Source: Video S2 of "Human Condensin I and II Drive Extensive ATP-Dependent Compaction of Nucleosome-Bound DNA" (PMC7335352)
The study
The authors purify the human SMC complexes condensin I and II, examine their architecture, and use single-molecule imaging to test what they do to naked and nucleosome-bound DNA.

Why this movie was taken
It is an example from the single-tethered DNA curtain assay, a cell-free TIRF experiment. One lambda-DNA molecule (48.5 kb) stained with YOYO1 (white; shows DNA) is anchored by one end to a lipid bilayer at a chromium barrier and stretched by continuous buffer flow. The tethered end is toward the top, the free end toward the bottom (inferred from the text). Unlabeled wild-type human condensin II (reported at 20 nM, with 4 mM ATP, 37°C) is flowed in; the protein itself is not visible. Narrow left strip: the molecule over time. Right, after the white line: a static kymograph of the same recording, time running left to right. Images about 5 s apart; the clock reads 540 sec at the end. Scale bars in the kymograph: vertical 2 µm, horizontal 60 s.

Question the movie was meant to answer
Does the length or the YOYO1 signal distribution of the DNA molecule change in the presence of condensin II and ATP, and if so where, when and how fast?

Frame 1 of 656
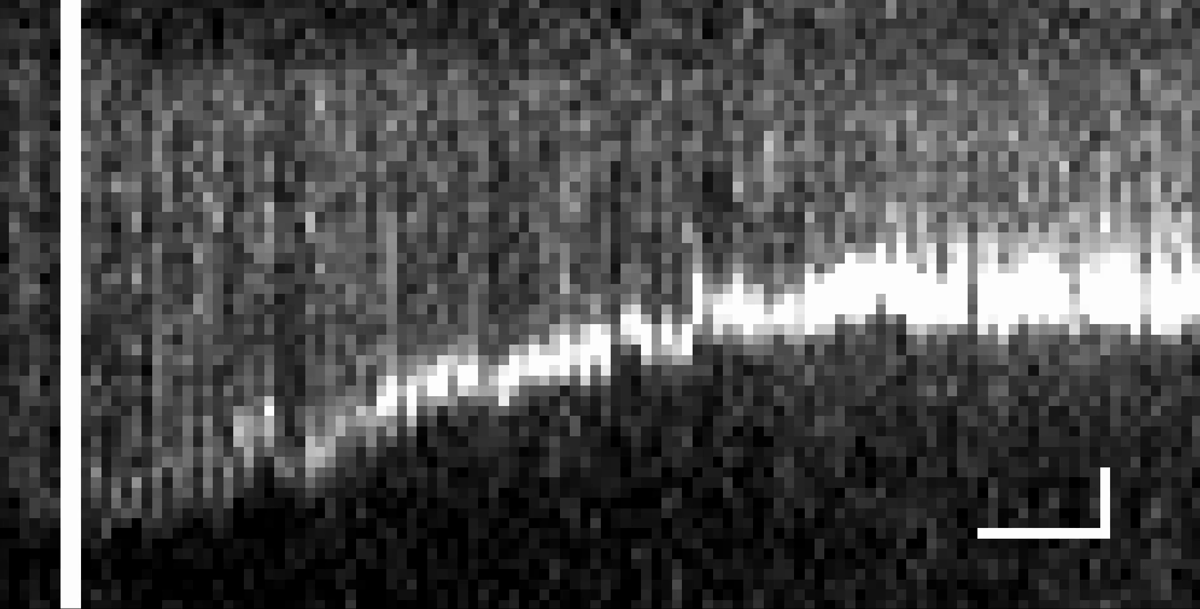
This cell-free system contains one lambda-DNA molecule, anchored at one end to a lipid bilayer and held out by buffer flow, with human condensin II supplied in solution with ATP. Condensin II is a ring-shaped SMC motor: its SMC2-SMC4 ATPase works with a kleisin and two HEAT-repeat subunits that help grip DNA. In other single-molecule work, condensins use ATP hydrolysis to reel DNA into loops, the activity thought to shape mitotic chromosomes. Here the protein is unlabelled, so its action must be inferred from YOYO1-stained DNA: compaction should pull the free end toward the tether and concentrate stain wherever DNA is gathered. Drag tension is highest at the anchor and falls to nearly zero at the free end, so the slack downstream DNA should be easiest to capture.

At the start the DNA is still extended. Its faint, grainy YOYO1 signal spans roughly 13 µm before fading to background, fairly close to the roughly 16 µm contour of unstained lambda DNA, and no bright cluster interrupts it. Condensin II has therefore not measurably compacted it yet, though undetected binding is possible. The accompanying kymograph already displays the whole recording, including later shortening into a bright focus, so only the strip reports the present state.

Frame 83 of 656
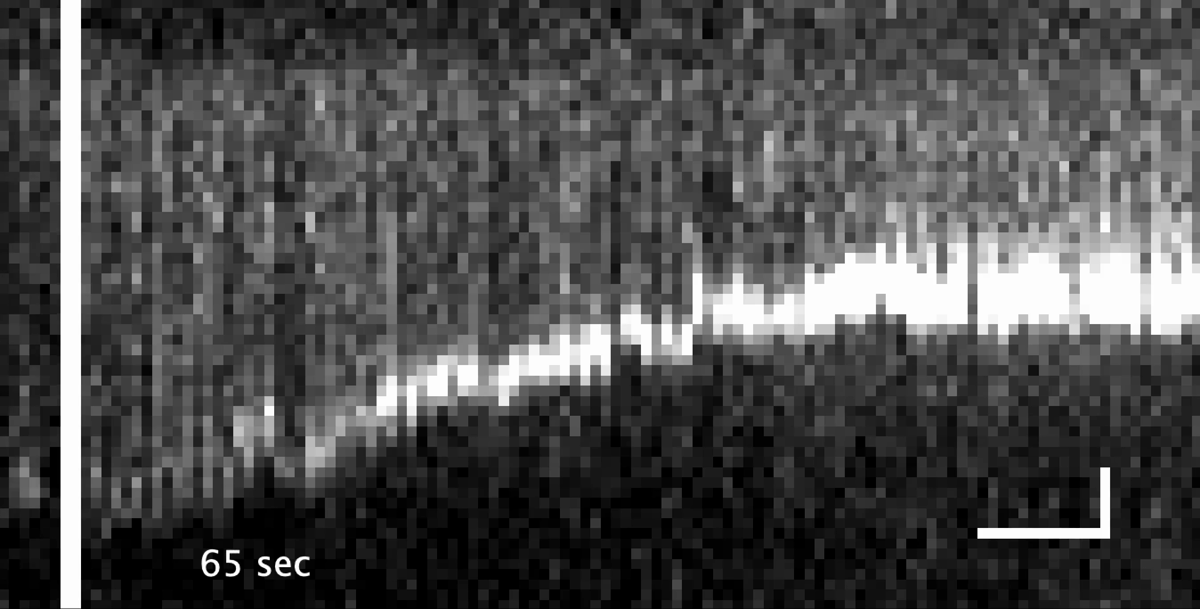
Condensin II has produced little net compaction in the first 65 seconds. The DNA still spans almost its original length, the free end having receded by no more than roughly 0.5 µm, and its upstream portion shows no persistent cluster. YOYO1-rich patches come and go near the free end, at 0, 5, 20, 45 and 65 s, the brightest at 45 s. They lie anywhere from about 11 to 13 µm from the barrier without a steady trend, and a similar patch shows briefly farther upstream at 35 s. This is flicker of a loosely stretched molecule, not yet progressive retraction.

The free end is where tension is near zero, so condensin II could probably gather slack DNA there before it can pull against the drag on upstream DNA. But a flow-stretched end also coils and swings through the TIRF illumination depth unaided, and the 45 s patch reaches the edge of the recorded strip, where neighbouring DNA could contribute. The slow start may reflect protein arrival, loading, or small loops that keep slipping. Persistent brightening together with continued retraction would argue for active compaction.

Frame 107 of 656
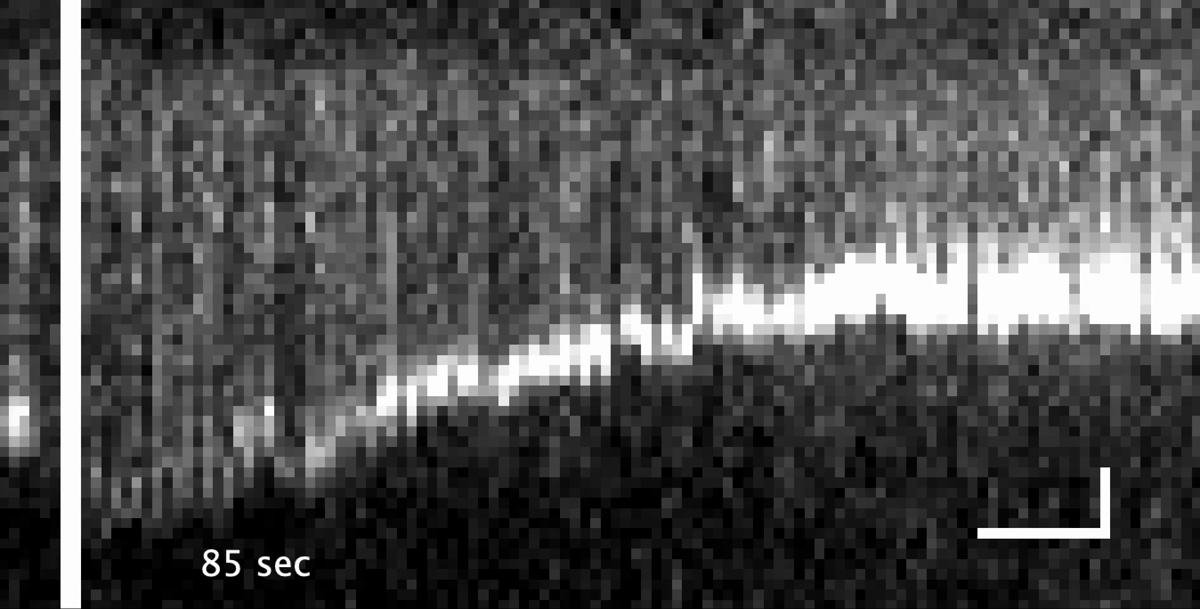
Condensin II is now probably gathering DNA at the free end, because the YOYO1-rich patch there has moved toward the tether and can be followed in every image from 65 to 85 s. It shifts by about 1.6 µm in all, mostly between 65 and 70 s. It then hovers, dims at 80 s, and is brightest and closest to the tether at 85 s. Little DNA signal remains beyond it, so the tip itself has retracted and its DNA is packed into the patch.

The DNA upstream still reaches the barrier without a lasting cluster, consistent with condensin II taking up the slackest DNA first. The halting advance could reflect a loop that grows and then stalls or slips, or several complexes bridging the coiled tip; unlabelled protein cannot separate these. Brightness is weaker evidence than position, since the upstream DNA also brightens at 85 s, as if the whole molecule sat deeper in the TIRF field. Whether the gain holds against flow is not yet clear.

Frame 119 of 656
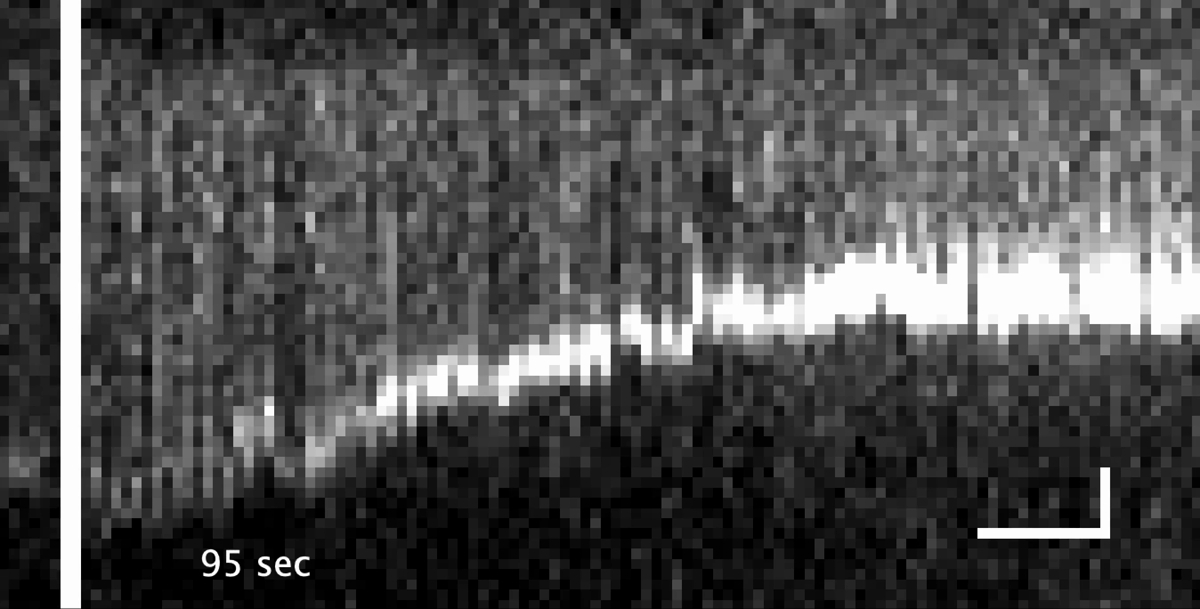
Condensin II's early gain at the free end does not hold against flow: the gathered DNA gives back most of its advance. Between 85 and 90 s the YOYO1 patch moves about 1 µm away from the tether, then only slightly farther by 95 s, leaving the tip about 0.4 µm short of its position at 65 s. The loss is abrupt, as expected if a small loop slips or a weak bridge lets go.

The dimming does not by itself show that DNA was released, because the upstream DNA fades too, suggesting that the whole molecule lifted in the TIRF field. Lifting could also contribute to the lengthening, since faster flow away from the bilayer pulls harder, so part of the shortening seen at 85 s may have been passive and my earlier "probably gathering" was too confident. A faint patch remains at the tip, so some DNA may still be held, but stable compaction is not yet established.

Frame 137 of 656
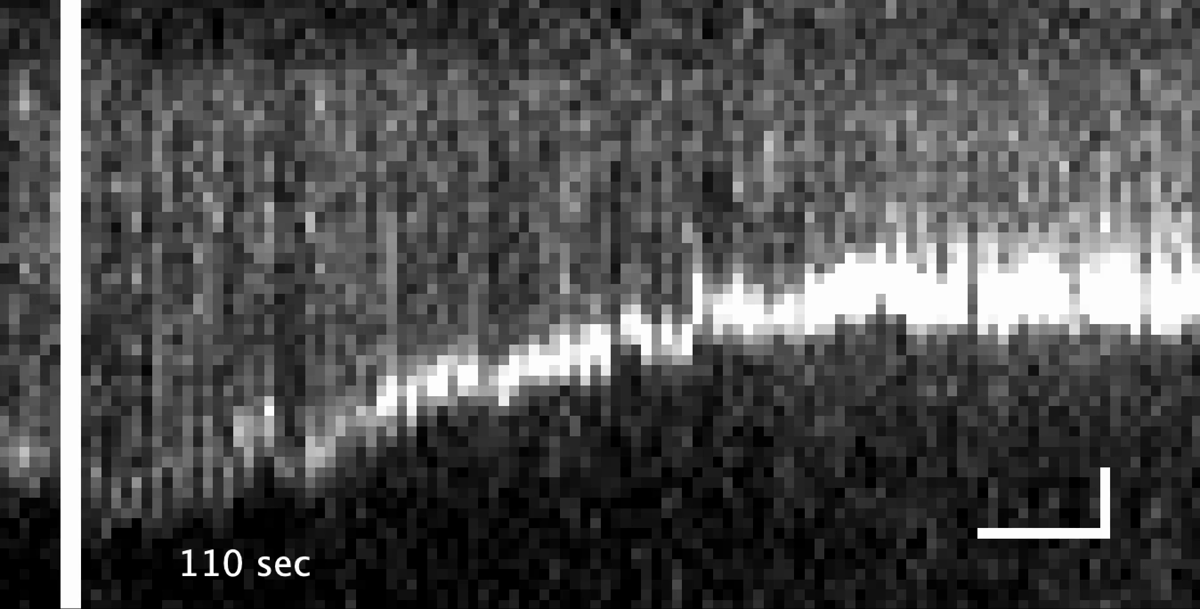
Condensin II probably still holds a small amount of gathered DNA at the free end, but it has not shortened the molecule further since the slip. The YOYO1 patch is barely detectable at 100 s, returns strongly at 105 s and persists, dimmer, at 110 s. It lies within about 0.3 µm of its 95 s position, a shift too small to count as retraction.

The upstream DNA also dims at 100 s and recovers with the patch, so the whole molecule probably lifted and settled in the TIRF field rather than releasing and recapturing its tip. At 105 s, however, the patch clearly outshines the upstream DNA, which suggests local concentration and supports the idea that the slip was only partial. Condensin II may be adding DNA to a small loop or cluster here, or may simply be bridging the slack end. Passive coiling remains possible until the patch stays bright and advances against flow.

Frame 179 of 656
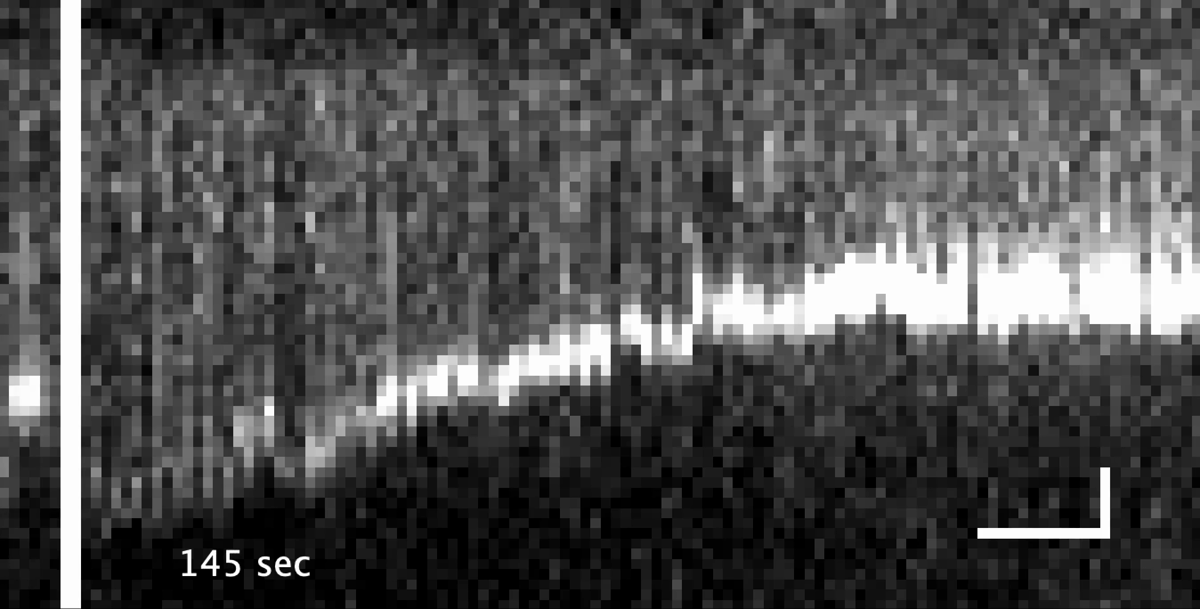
Condensin II is now compacting the DNA against flow. From 110 to 145 s the YOYO1 focus at the free end advances about 1.7 µm toward the tether, ending roughly 0.6-0.8 µm past its 85 s position. Most of the advance comes by 130 s, at roughly 0.07 µm/s. At 135 s the focus dims and slips back by about 0.7 µm, but it regains that ground by 140 s and moves on slightly by 145 s. Because it also dims at 120 and 130 s without retreating, vertical motion in the TIRF field cannot explain the net gain, and passive coiling becomes unlikely.

The dark space beyond the focus, with fainter DNA still running up to the barrier, indicates that the free end is gathered into one growing cluster. Condensin II could be reeling upstream DNA into a loop, or several complexes could be bridging it. The brief setback and quick recovery may be a loop that slipped and was regrown, or a momentary stretch of the whole molecule as it lifted into faster flow. At 145 s the focus is at its brightest so far, consistent with more DNA held.

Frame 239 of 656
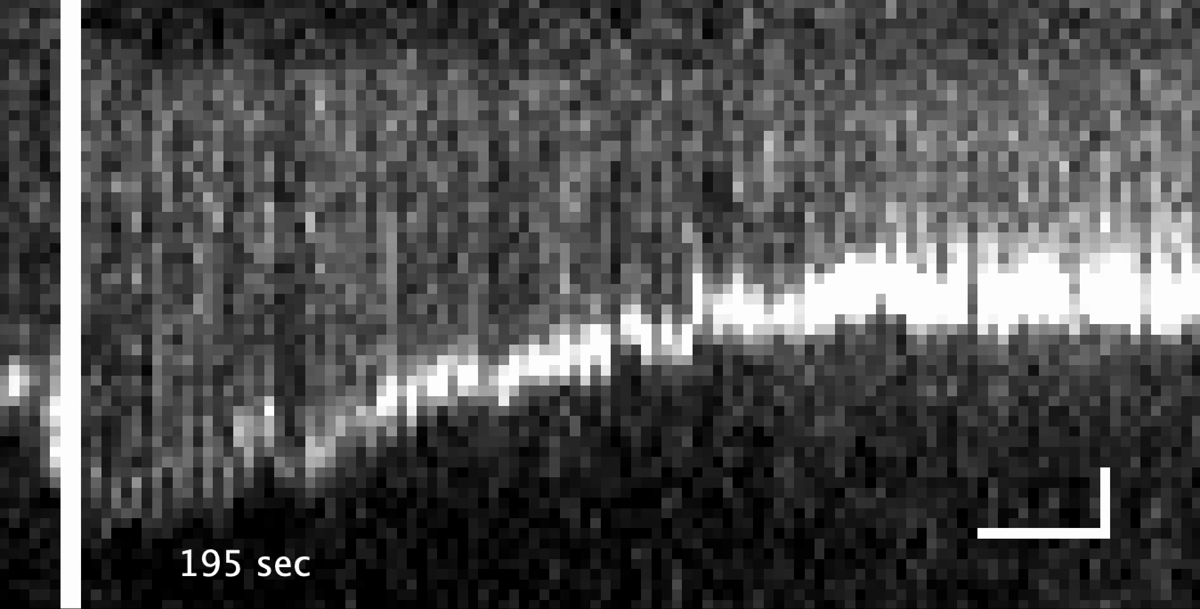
Condensin II's compaction has slowed almost to a halt, with DNA gathering and slippage probably close to balance. From 145 to 175 s the YOYO1 focus gains roughly 0.7 µm toward the tether. By 195 s it has given back about half, for a net gain near 0.3 µm, only about one pixel. That averages under 0.01 µm/s, roughly a tenth of the earlier fast phase. Unlike the slip after 85 s, however, this setback leaves most of the accumulated compaction intact, as expected if several complexes or loops share the load and only part of the cluster yields.

The sharp dimming at 175 s is not unpacking, because the focus stays near its advanced position and brightens again by 185 s. The cluster also swings sideways while remaining compact. The elongated signal appearing beside and downstream of it by 185 s is probably a neighbouring DNA molecule, not a released tail, since nothing visible joins the two.

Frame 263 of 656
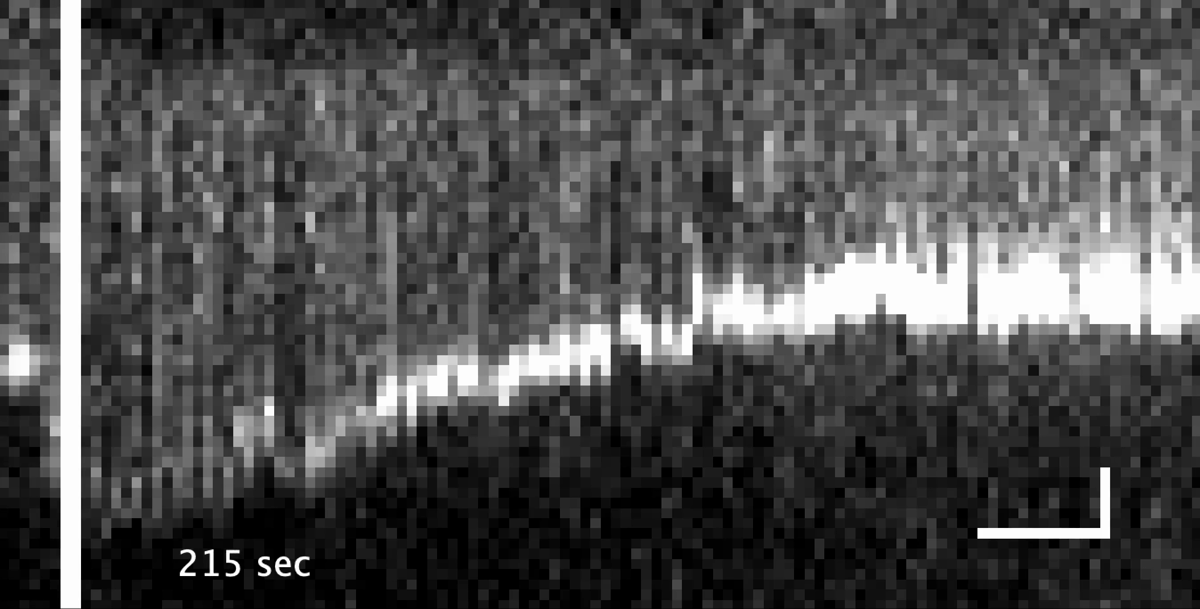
Condensin II has resumed net compaction, recovering the DNA lost in the last setback. The YOYO1 focus barely moves from 195 to 200 s, then advances about 0.4 µm toward the tether by 205 s. It holds there at 210 s and edges forward again by 215 s, for a total gain near 0.6 µm. That averages about 0.03 µm/s, slower than the 110-130 s phase. It only restores, or slightly exceeds, the 175 s position, so "almost to a halt" described a pause, not a limit set by tension.

The focus keeps its place as it dims at 210 s, then returns compact and very bright, as expected if gathered DNA stays held while the molecule moves in depth. Renewed reeling by a stalled complex or additional condensin II joining the cluster could explain the restart. At 205 s the neighbouring signal extends alongside the upstream DNA, supporting its reading as a separate molecule rather than a released tail.

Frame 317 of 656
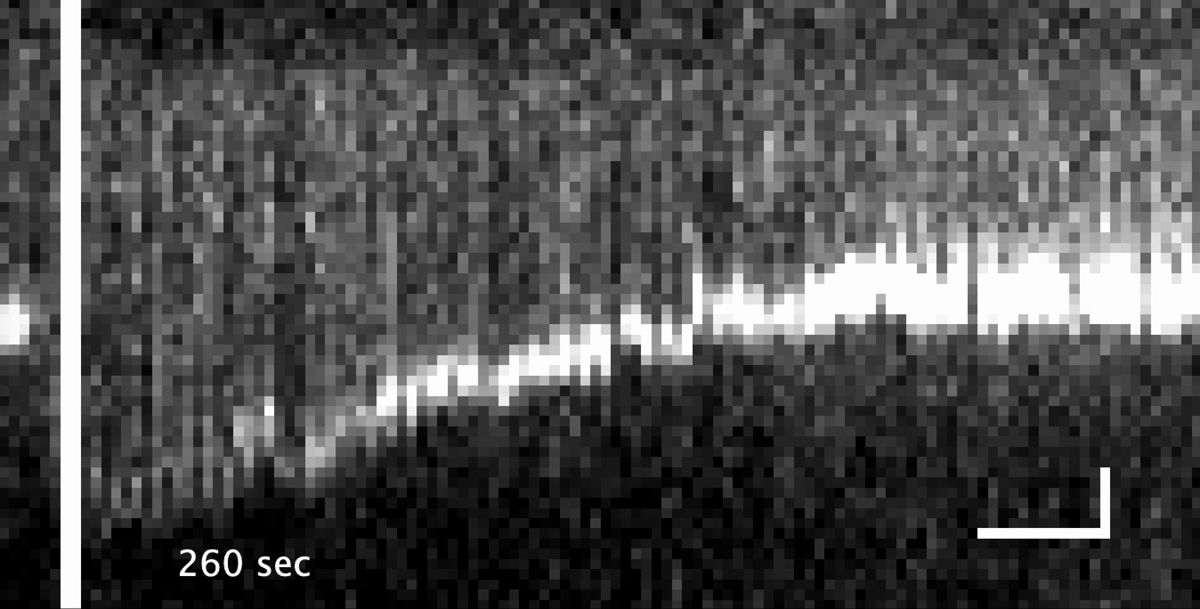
Condensin II keeps compacting the DNA in uneven steps, bringing the YOYO1 focus about 1.2 µm closer to the tether in 45 s. The focus pauses until 220 s, creeps forward by about 0.5 µm by 245 s, and slips by no more than a pixel at 250 s. It then advances about 0.7 µm by 260 s, close to the rate of the 110-130 s phase. Roughly 8 µm of the original 13 µm now separates it from the barrier.

Rapid gain this far upstream, where tension was initially higher, argues against capture of free-end slack alone. Loop enlargement or bridging of the cluster to upstream DNA could both explain it. The last jump rests on one image, and the cluster is also swinging sideways, so a brief flow fluctuation may contribute. The focus broadens as it advances, consistent with more DNA being held, though its saturated signal cannot measure how much. The DNA upstream shows no second stable cluster, so compaction still appears to build at one site.

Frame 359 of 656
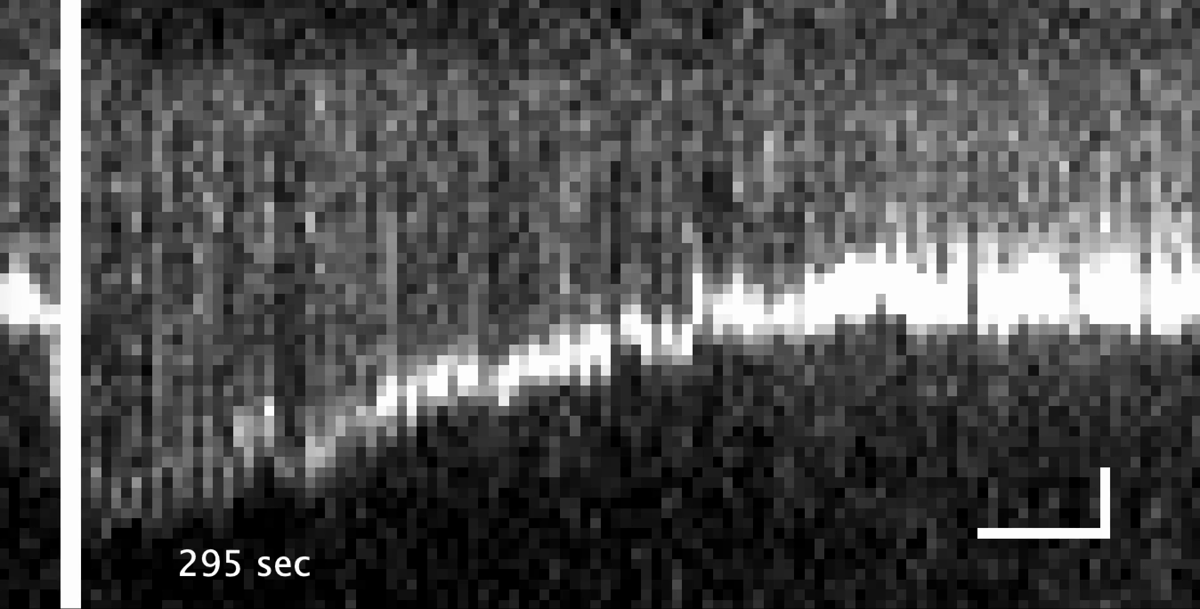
Condensin II loses most of its recent gain, then the cluster jumps upstream as other DNA comes close to it. The YOYO1 focus holds until 265 s and slips about 0.8 µm by 275 s, recovers roughly half by 280 s, and lies slightly back again at 285-290 s. The slip undoes the jump at 260 s, so that step was less secure than I suggested. The strong dimming at 275 s resembles earlier excursions in depth, since the compact focus returns.

A second compact YOYO1 spot then appears upstream of the focus, about 2 µm away beside the molecule at 285 s and about 3 µm away in line with it at 290 s. It may be a short-lived second cluster, part of a neighbouring molecule or a passing DNA fragment. By 295 s it is gone as a separate spot, and the focus has advanced about 1.1 µm in 5 s, roughly three times the 110-130 s rate. It is also much larger, with a bright band linking it to the neighbouring downstream signal. The spot may have merged with the focus, or condensin II may be bridging two molecules, although a brief overlap could look similar. Added DNA from elsewhere would enlarge the focus and shift its centre, so one image cannot establish fast loop growth.

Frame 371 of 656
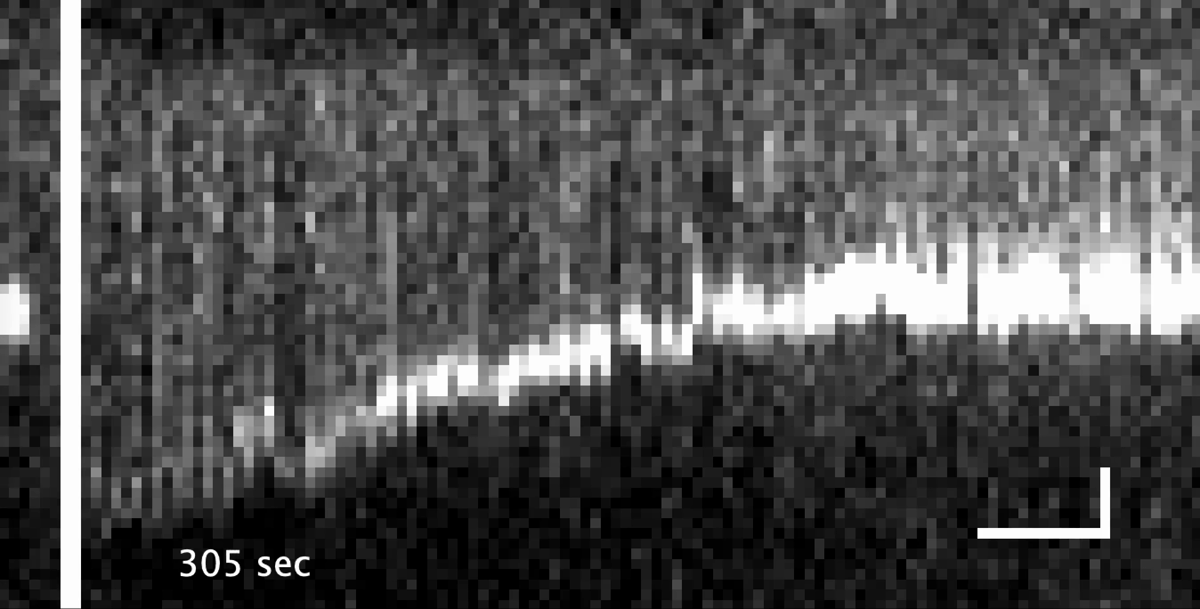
Condensin II keeps most of the compaction gained in the last jump, although the DNA no longer visibly joins its neighbour. The YOYO1 focus slips about 0.3-0.4 µm from the tether by 305 s. That is only about one pixel and leaves roughly 0.7 µm of the 1.1 µm advance in place, with the cluster about 7 µm from the barrier.

The band linking the molecules is gone by 300 s, when the neighbouring signal is dimmer and separate, and that signal has left the strip at 305 s. The contact was therefore brief, either an overlap or a weak bridge that let go. Because the focus stays upstream without it, overlap with the neighbour alone cannot explain the advance. DNA of this molecule was probably gathered too, by loop growth or bridging, perhaps including the second spot seen just upstream at 285-290 s, which has not reappeared. The smaller focus need not mean DNA was released, since the contact had enlarged it and it now sits at the edge of the recorded strip.

